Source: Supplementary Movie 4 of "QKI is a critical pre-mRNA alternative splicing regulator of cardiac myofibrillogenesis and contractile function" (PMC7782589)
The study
The authors use CRISPR/Cas9 to delete the RNA-binding protein QKI, a regulator of pre-mRNA splicing, in human embryonic stem cells (hESCs). They differentiate mutant and control cells into cardiomyocytes with a monolayer protocol (CHIR-99021, then IWP-2) and compare their differentiation, structure and contractile function.

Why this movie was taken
It belongs to a set filming control (H1) and QKI-deficient (clones H1-7 and H1-8) sheets at Day-15 and Day-30 of differentiation. By its label, this one is the unedited control H1 at Day-30. The file is listed out of numerical order, so a swap with Movie 3 (QKI-deficient H1-8, Day-15) cannot be fully excluded. Single panel, greyscale, apparently transmitted light; no fluorescent marker is mentioned. A monolayer sheet fills the field between black bars at top and bottom. No stimulation is mentioned. No clock or scale bar is visible in the frames supplied; frame interval and magnification are not given.

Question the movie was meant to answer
What spontaneous contractile activity, if any, does the sheet show, and how does it compare across the field and over time?

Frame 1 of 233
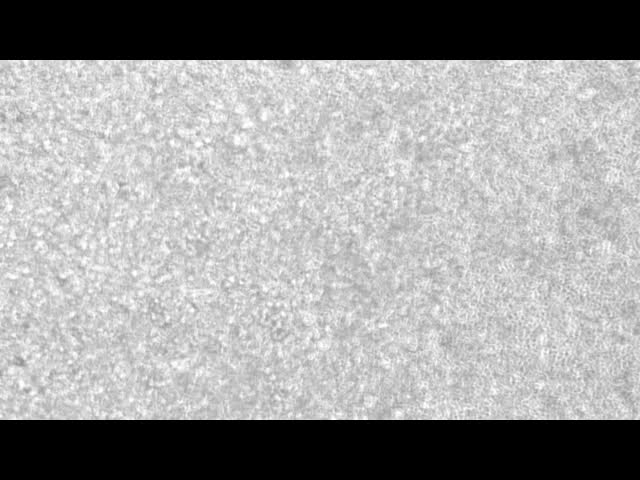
The system is a confluent sheet of cells differentiated from human embryonic stem cells: Wnt signalling was first activated with CHIR-99021 to induce mesoderm, then blocked with IWP-2 to steer it to the cardiac fate. In such cultures, immature cardiomyocytes fire spontaneously. Membrane depolarisation admits calcium through L-type channels, the sarcoplasmic reticulum releases more, and calcium binding to troponin lets myosin pull on actin within sarcomeres. Gap junctions pass the excitation on, so a well-coupled sheet can beat as a unit, while non-myocytes or poor coupling can break it into patches. QKI matters because it regulates pre-mRNA splicing, probably including transcripts for the contractile apparatus; this sheet, labelled unedited H1 at Day-30, should supply the normal reference, if the label is right.

The cells now form a continuous layer with no clear gaps, giving excitation and force an uninterrupted path if they are coupled. One side has coarser, rounded bright bodies, perhaps piled-up or loosely attached cells, and the other a finer, more even grain, though focus could contribute. Neither texture identifies myocytes, and sarcomeres are not resolved. A single still cannot separate rest from contraction; displacement and recoil of these granules will be the test.

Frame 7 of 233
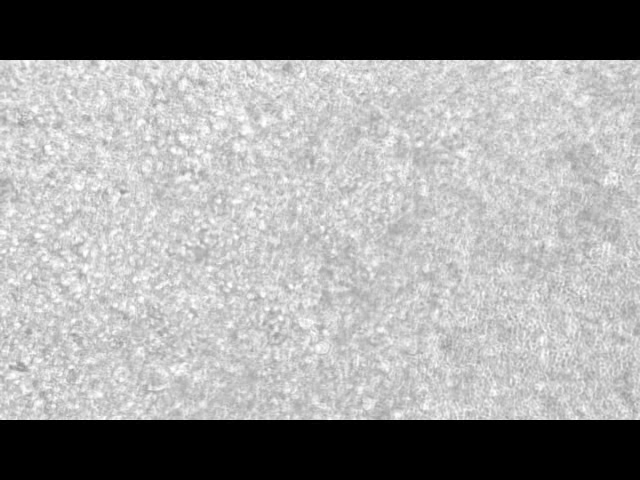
The sheet is already in motion as the movie opens, so this is part of a contraction cycle and not a quiet interval. The cells of the coarser side glide together toward the end that holds the dark notched structure, quickest at first, then more slowly, and have gone about one bright body's width by frame 7. Around the dark patches on the finer side, cells hardly move until frame 6, then jump by about the same distance in one frame. The evenly grained corner of that side stays nearly fixed, which argues against a shift of the whole dish.

The early glide is probably elastic recoil from a pull before the first frame, while the abrupt step would fit calcium reaching threshold and cross-bridges shortening myocytes that tow their neighbours. Movement alone cannot show calcium or voltage, and the step may look sharper than it was if the encoding updates late. Motion in one direction does not yet show a rhythm, and the frame interval is unknown.

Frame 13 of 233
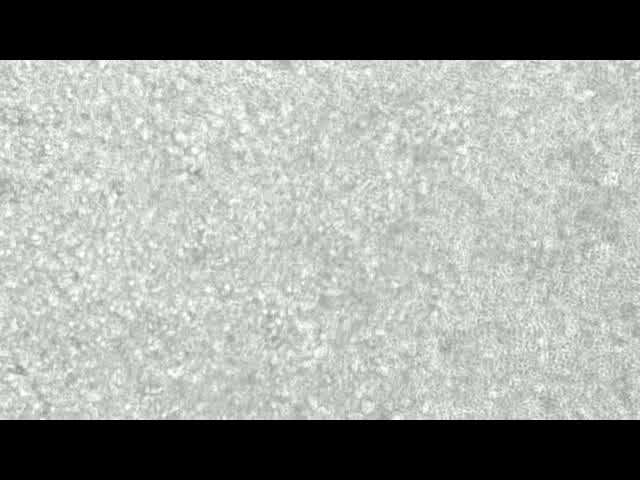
The sheet reaches the end of a coordinated pull here and begins to recoil. The coarser side continues in the same direction by more than another bright body's width, reaches its furthest point at about frames 11 to 12 and is already springing back by frame 13. Cells around the dark patches on the finer side travel as part of the same movement, but they turn a frame or two earlier and have returned most of the way by frame 13. Only the evenly grained corner moves little.

At the furthest point, cells near the notched end of the coarser side are packed closer together while those in the middle of the field are drawn apart. Such local crowding points to shortening there and not only to passive carriage: calcium has probably recruited cross-bridges in these myocytes, which stretch the tissue behind them through junctions and matrix. The quick reversal would follow as calcium is cleared and the stretched neighbours pull back. One excursion does not give a rhythm.

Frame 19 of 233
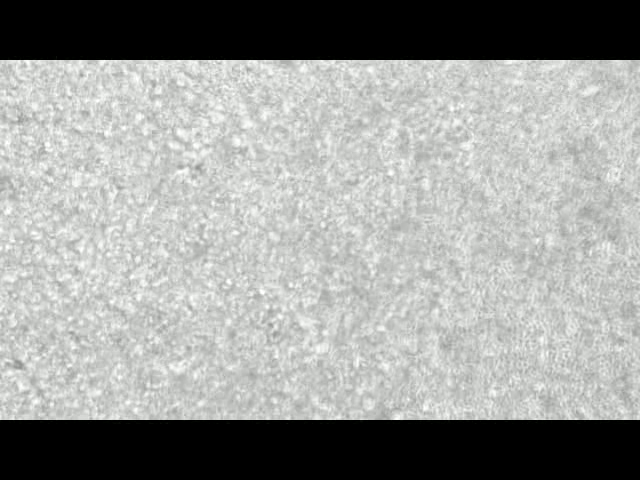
The coarser side relaxes here. Its cells recoil in one direction, with most of the movement in the first few frames, then slow and nearly hold, ending within about a bright body's width of where they sat at frame 1. The crowding near the notched end eases as they go. Slowing of this kind would fit calcium being pumped back into the sarcoplasmic reticulum, cross-bridges detaching, and stretched neighbours and matrix pulling the cells back.

Cells around the dark patches on the finer side, which recoiled earlier, creep only slightly for most of the interval. At the very end those nearest the far corner begin to move away from the notched end, while the coarser side is still almost stationary. A new pull therefore seems to be starting on the finer side, perhaps just beyond the field. It could be contraction of the myocytes there or a tug from neighbours outside the view, and a shift this small does not separate the two.

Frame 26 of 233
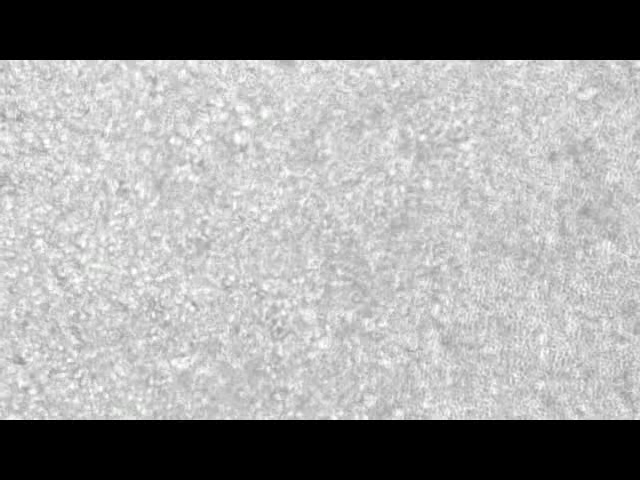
A second pull sweeps the sheet, in the opposite direction and starting on the finer side. Between frames 20 and 21 the cells around the dark patches jump by more than a bright body's width, away from the notched end. The coarser side follows in broadly the same direction, reaching its furthest point at about frame 24, when the dark patches are already returning; this delay is why the two sides briefly move against each other. By frame 26 both lie almost where they were at frame 1.

The jump on the finer side is the fastest movement so far, and tissue across the coarser side and middle is stretched while cells near the far corner draw slightly closer. Myocytes at or beyond that corner are therefore probably shortening and dragging the rest through junctions and matrix. The lag of one to three frames could be conduction or a mechanical delay. With the pull toward the notched end, it completes one cycle of about 25 frames containing two opposed movements; whether they are two phases of one beat or separate contractions is open.

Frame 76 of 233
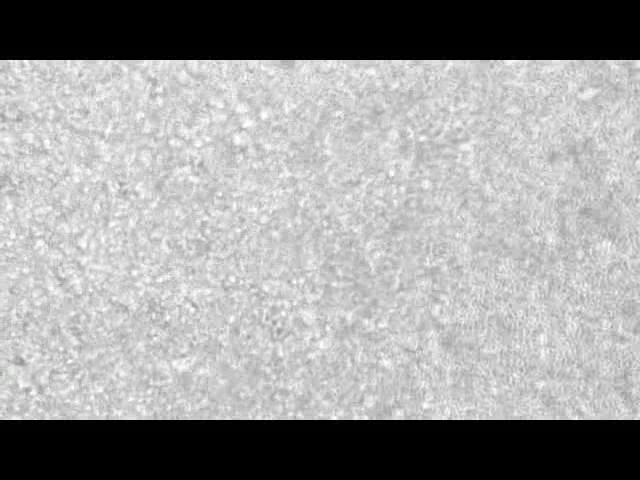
The sheet beats through two further full cycles, about 25 frames each, and its cells return to almost exactly the positions they held at frame 26. The coarser side is furthest toward the notched end near frames 36 and 61, and furthest the other way near 48 and 72, with a swing of roughly three to four bright bodies' widths. Cells around the dark patches on the finer side swing about as far and turn slightly earlier. Only the evenly grained corner is nearly still, moving less than one body's width.

Between the two extremes the notched end of the coarser side shortens by a few per cent, slightly more along one axis than the other, while tissue near the dark patches lengthens by about 2 per cent. The two regions therefore seem to pull in turn, each stretching the other, with junctions and matrix bearing the load elastically. Calcium release and reuptake presumably drive each round. The still corner may be firmly attached or poor in myocytes. No gap or lasting pull toward a focus appears.

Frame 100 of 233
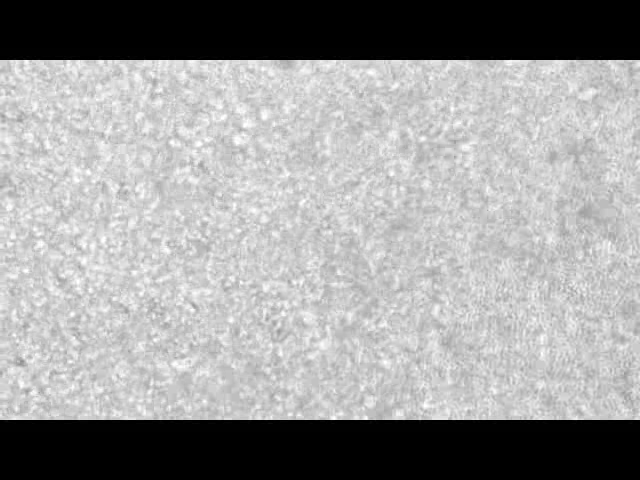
The sheet completes one more cycle without visible change in organisation, so the layer withstands repeated loading. The coarser side swings toward the notched end, reaching its furthest point near frame 86, then passes back through its starting position to the opposite extreme near frame 97, and is returning by frame 100. The swing again covers three to four bright bodies' widths, and its timing continues the earlier rhythm of about 25 frames.

Most of the finer side takes part: cells around the dark patches lead by one to three frames and travel nearly as far. The exception is still the evenly grained corner. The movement thus fades gradually toward one corner, with no sharp border between a beating and a silent half, as expected if active myocytes pull on tissue that is increasingly stiff, firmly attached or weakly contractile there. Return to the same arrangement suggests that calcium release and clearance remain balanced well enough to allow relaxation, although calcium itself is not shown.

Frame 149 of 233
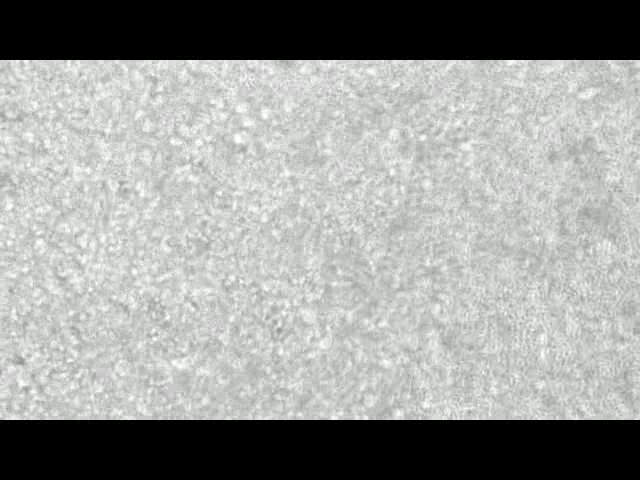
The sheet beats through two more full cycles with undiminished strength. The coarser side reaches the notched-end extreme near frames 111 and 136 and the opposite extreme near 122 and 147, each time swinging three to four bright bodies' widths, so its close match between frames 100 and 149 reflects the same point in the cycle and not rest. No gap, rounding-up or creep toward a contracting focus appears; adhesion and elastic recoil probably restore the cells after each pull, so no residual shortening accumulates.

The same order holds in both cycles: cells around the dark patches on the finer side make the sudden move away from the notched end first, and the coarser side follows one to three frames later. Such repeatable order suggests that excitation, or the mechanical pull it causes, takes the same route each time. The evenly grained corner still moves less than one body's width. Loss of sharpness in moving cells comes partly from encoding and does not by itself show movement out of the plane.

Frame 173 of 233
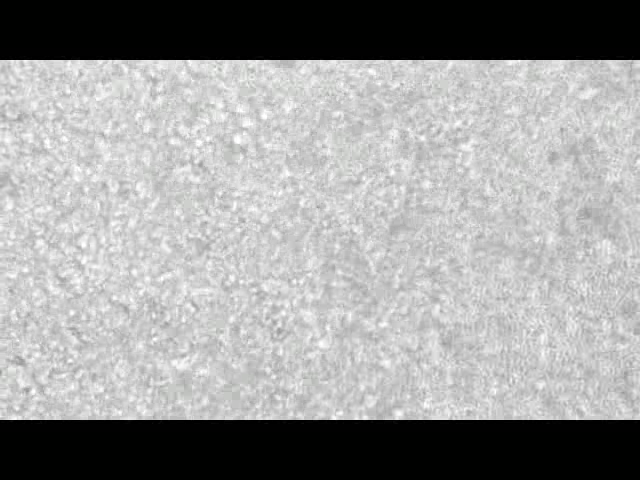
The sheet beats once more, and each pull is reversed without remodelling the tissue. The coarser side travels toward the notched end, turns near frame 160, recoils past its starting position to the opposite extreme near frame 171, and has only begun to come back by frame 173. The small notch and the speckled cluster are therefore still displaced at the end and have not settled at rest, and the cells are carried continuously with only a brief slowing between pulls.

Cells around the dark patches on the finer side swing nearly as far and again move first, in keeping with a pull that starts at or beyond that corner and then spreads. The evenly grained corner lags in size, not in rhythm: it moves less than one body's width but in time with the rest. Being attached to the same layer, it could be weakly contractile or simply towed. Steady amplitude suggests that excitation keeps recruiting the same myocytes on every beat, although neither voltage nor calcium is recorded.

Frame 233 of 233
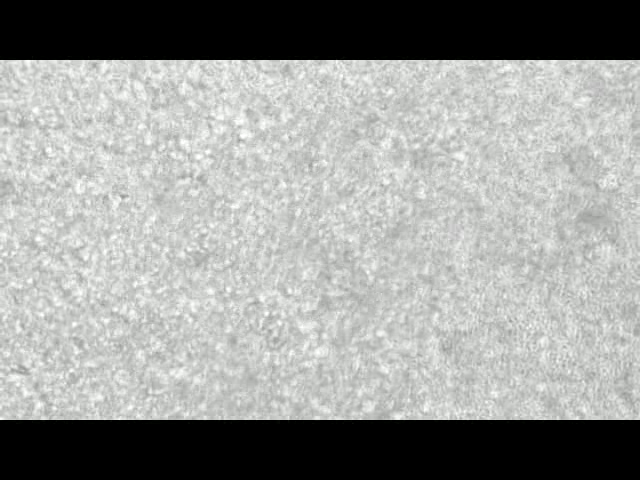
The sheet continues to beat to the last frame, through nearly two and a half cycles. The coarser side is furthest toward the notched end near frames 185 and 210 and furthest the other way near 196 and 221; by frame 233 it is again close to the notched-end extreme. The swing is still three to four bright bodies' widths, so strength and rhythm have not declined. Between extremes the notched end shortens by a few per cent while tissue around the dark patches lengthens, which points to active shortening in the coarser side as well as passive carriage.

The two pulls differ in form. The move toward the notched end builds from a slow drift, whereas the move away starts with a sudden jump around the dark patches and reaches the coarser side one to three frames later. Unequal contraction of coupled regions, filtered by viscoelastic tissue, could produce this. A dark spot on the finer side fades and returns with the cycle, perhaps through tilt or focus as the cells are stretched. The behaviour fits a healthy, well-coupled control.

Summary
The sheet beats spontaneously, strongly and regularly across nearly the whole field. Known physiology would have calcium entry and release engage cross-bridges, and calcium clearance plus elastic recoil restore length; neither calcium nor voltage is recorded here. The coarser side reaches one extreme, toward its notched end, near frames 12, 37, 62, 86, 112, 136, 161, 186 and 210, and the other near 24, 48, 72, 97, 122, 147, 171, 196 and 221. One cycle lasts 24.7 frames, with steady amplitude and no missed beat. Most tissue swings by three to four bright bodies' widths, including the finer side around its dark patches; only the evenly grained corner of that side moves less than one.

Each cycle has two opposed movements. A sudden jump away from the notched end starts on the finer side and reaches the coarser side one to three frames later; a slower-building pull then brings the tissue back toward the notched end. At that second extreme the cells near the notched end are a few per cent closer together and those around the dark patches about 2 per cent further apart. Frames 26, 76, 100, 149 and 173 fall at nearly the same phase, so their likeness shows precise return and not rest.

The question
The movie answers most of it. The sheet contracts spontaneously, the whole field keeps one rhythm, and the timing difference across it is under about a tenth of a cycle. About one frame in seven repeats its predecessor, so timings hold to about one frame. Rate in seconds, force and conduction velocity remain unresolved.

The paper's other movies support the control label. The Day-15 control also beats strongly across its field. The Day-15 H1-8 sheet beats with displacement roughly eight times smaller and looks different, so a swap with that movie is very unlikely; the Day-30 H1-7 and H1-8 sheets show almost no displacement. Magnification may differ between films, and single examples do not measure an average effect. The contrast agrees with reports that QKI loss mis-splices myofibril genes and disrupts sarcomeres (PMC10202634).

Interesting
First, the rhythm is very even. One dominant pacemaker region entraining well-coupled myocytes would explain it, and a re-entrant wave is an alternative. Confidence in the regularity is high, in its cause low. A looped file is unlikely, because cycles are not identical and the field drifts very slowly. Voltage mapping of the whole well and gap-junction block would test this.

Second, the two opposed pulls suggest that neighbouring regions shorten and stretch in turn. In other stem-cell-derived monolayers on rigid surfaces, contraction is multiphasic even where action potentials are identical, and modelling attributes this to unequal cells pulling on each other (PMC9299844); contraction can also begin at several sites under one propagating excitation (PMC7511828). Confidence in the pattern is good; whether it is one biphasic beat or two contractions per cycle is open. Simultaneous calcium imaging, or releasing the sheet from its substrate, would decide.

Third, displacement fades smoothly toward one corner while its timing stays with the rest. That corner could be firmly attached, stiffer or poor in myocytes. The gradient is certain, its cause unknown. Troponin and connexin-43 staining of the filmed field, regional stiffness measurements and cutting between regions would distinguish them.

